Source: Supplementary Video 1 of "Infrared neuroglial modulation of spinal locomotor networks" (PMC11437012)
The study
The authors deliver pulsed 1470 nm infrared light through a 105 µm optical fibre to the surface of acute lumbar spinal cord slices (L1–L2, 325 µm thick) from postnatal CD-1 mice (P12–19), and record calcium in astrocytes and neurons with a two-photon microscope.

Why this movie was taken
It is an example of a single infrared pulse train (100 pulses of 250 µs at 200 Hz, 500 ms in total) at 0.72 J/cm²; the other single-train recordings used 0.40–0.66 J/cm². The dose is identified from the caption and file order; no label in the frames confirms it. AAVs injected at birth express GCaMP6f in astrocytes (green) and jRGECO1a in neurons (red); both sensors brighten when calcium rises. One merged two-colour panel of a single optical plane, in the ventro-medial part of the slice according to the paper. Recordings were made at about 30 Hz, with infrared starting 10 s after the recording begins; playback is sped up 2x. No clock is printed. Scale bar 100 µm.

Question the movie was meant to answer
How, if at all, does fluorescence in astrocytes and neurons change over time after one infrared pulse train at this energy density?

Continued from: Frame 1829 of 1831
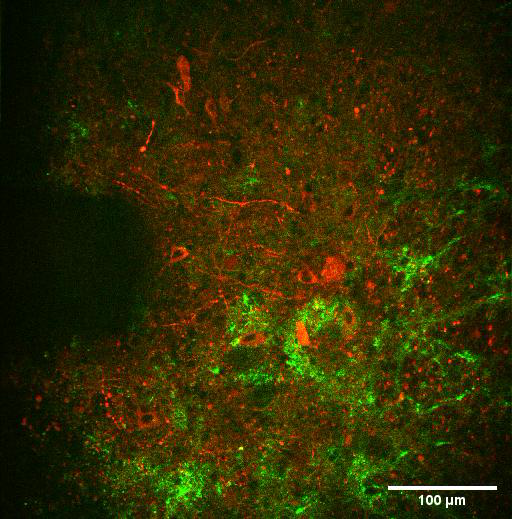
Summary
Astrocytes regulate calcium branch by branch: stores or membrane channels raise it, pumps lower it, and GCaMP6f reports the balance. Before the pulses, single astrocyte processes brightened and faded while neurons stayed quiet. Each displayed frame averages about 3.4 s, so rises and plateaus look slower and longer than they were. Allowing for that, both sensors dimmed for about 0.5 s from roughly 10.8 s, jRGECO1a by about a quarter and GCaMP6f by about a tenth. The loss was strongest beside the notch, which fits heating during the train. Astrocytes near the notch then raised calcium within half a second, nearly doubling GCaMP6f in one territory. Sites 150–235 µm from the notch followed about a second later. Near-notch calcium halved about 2.5 s after the train and was back near baseline by about 17–18 s. The star-shaped astrocyte and a distant node recovered more slowly, by about 20–25 s. To the end at 61 s, astrocytes made only local signals. Neurons recovered from the dimming and never rose above rest together.

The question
The movie answers partly. One train was followed by a transient, spreading astrocyte response (frames 289–337), its clearance (frames 389–545) and no second shared rise. Frames 277, 337 and 473 show this best. Neurons showed only brief dimming; small or single-spike signals could be missed.

This does not match the caption for 0.72 J/cm², which describes a sustained increase and damage: here the responding territory ends at its starting level. The companion recording of the same slice does show that, with GCaMP6f and jRGECO1a near the notch still about 75% and 60% up at its end. The caption for 0.58 J/cm² describes propagating astrocyte signals, as seen here. The two files may therefore be swapped and the dose here lower; no label confirms it. One train cannot show a threshold or dose relationship.

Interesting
The response moved outward at roughly 100 µm per second, slower than heat should spread over this distance. ATP or gap-junction signalling could carry it, or weakly warmed cells could respond later. Confidence is moderate for the order, based on 12 sites, and low for the cause. Unaveraged recordings with purinergic or gap-junction block would test it.

One short branch beside the long upper neurite, lit during the shared rise, signalled again at about 15–20 s and 23–28 s. It may be a microdomain that repeatedly refills its stores, or one sensitised by heat. Confidence is high for recurrence, low for cause. Longer baselines, sham trains and store depletion would help.

Neighbouring territories responded unequally: the one capping the ring-shaped neuron gained strongly, its neighbour only a few per cent. Temperature, receptor or channel content, or resting calcium could differ. Confidence is high for the difference. Temperature mapping and a calcium-insensitive astrocyte marker would separate these.

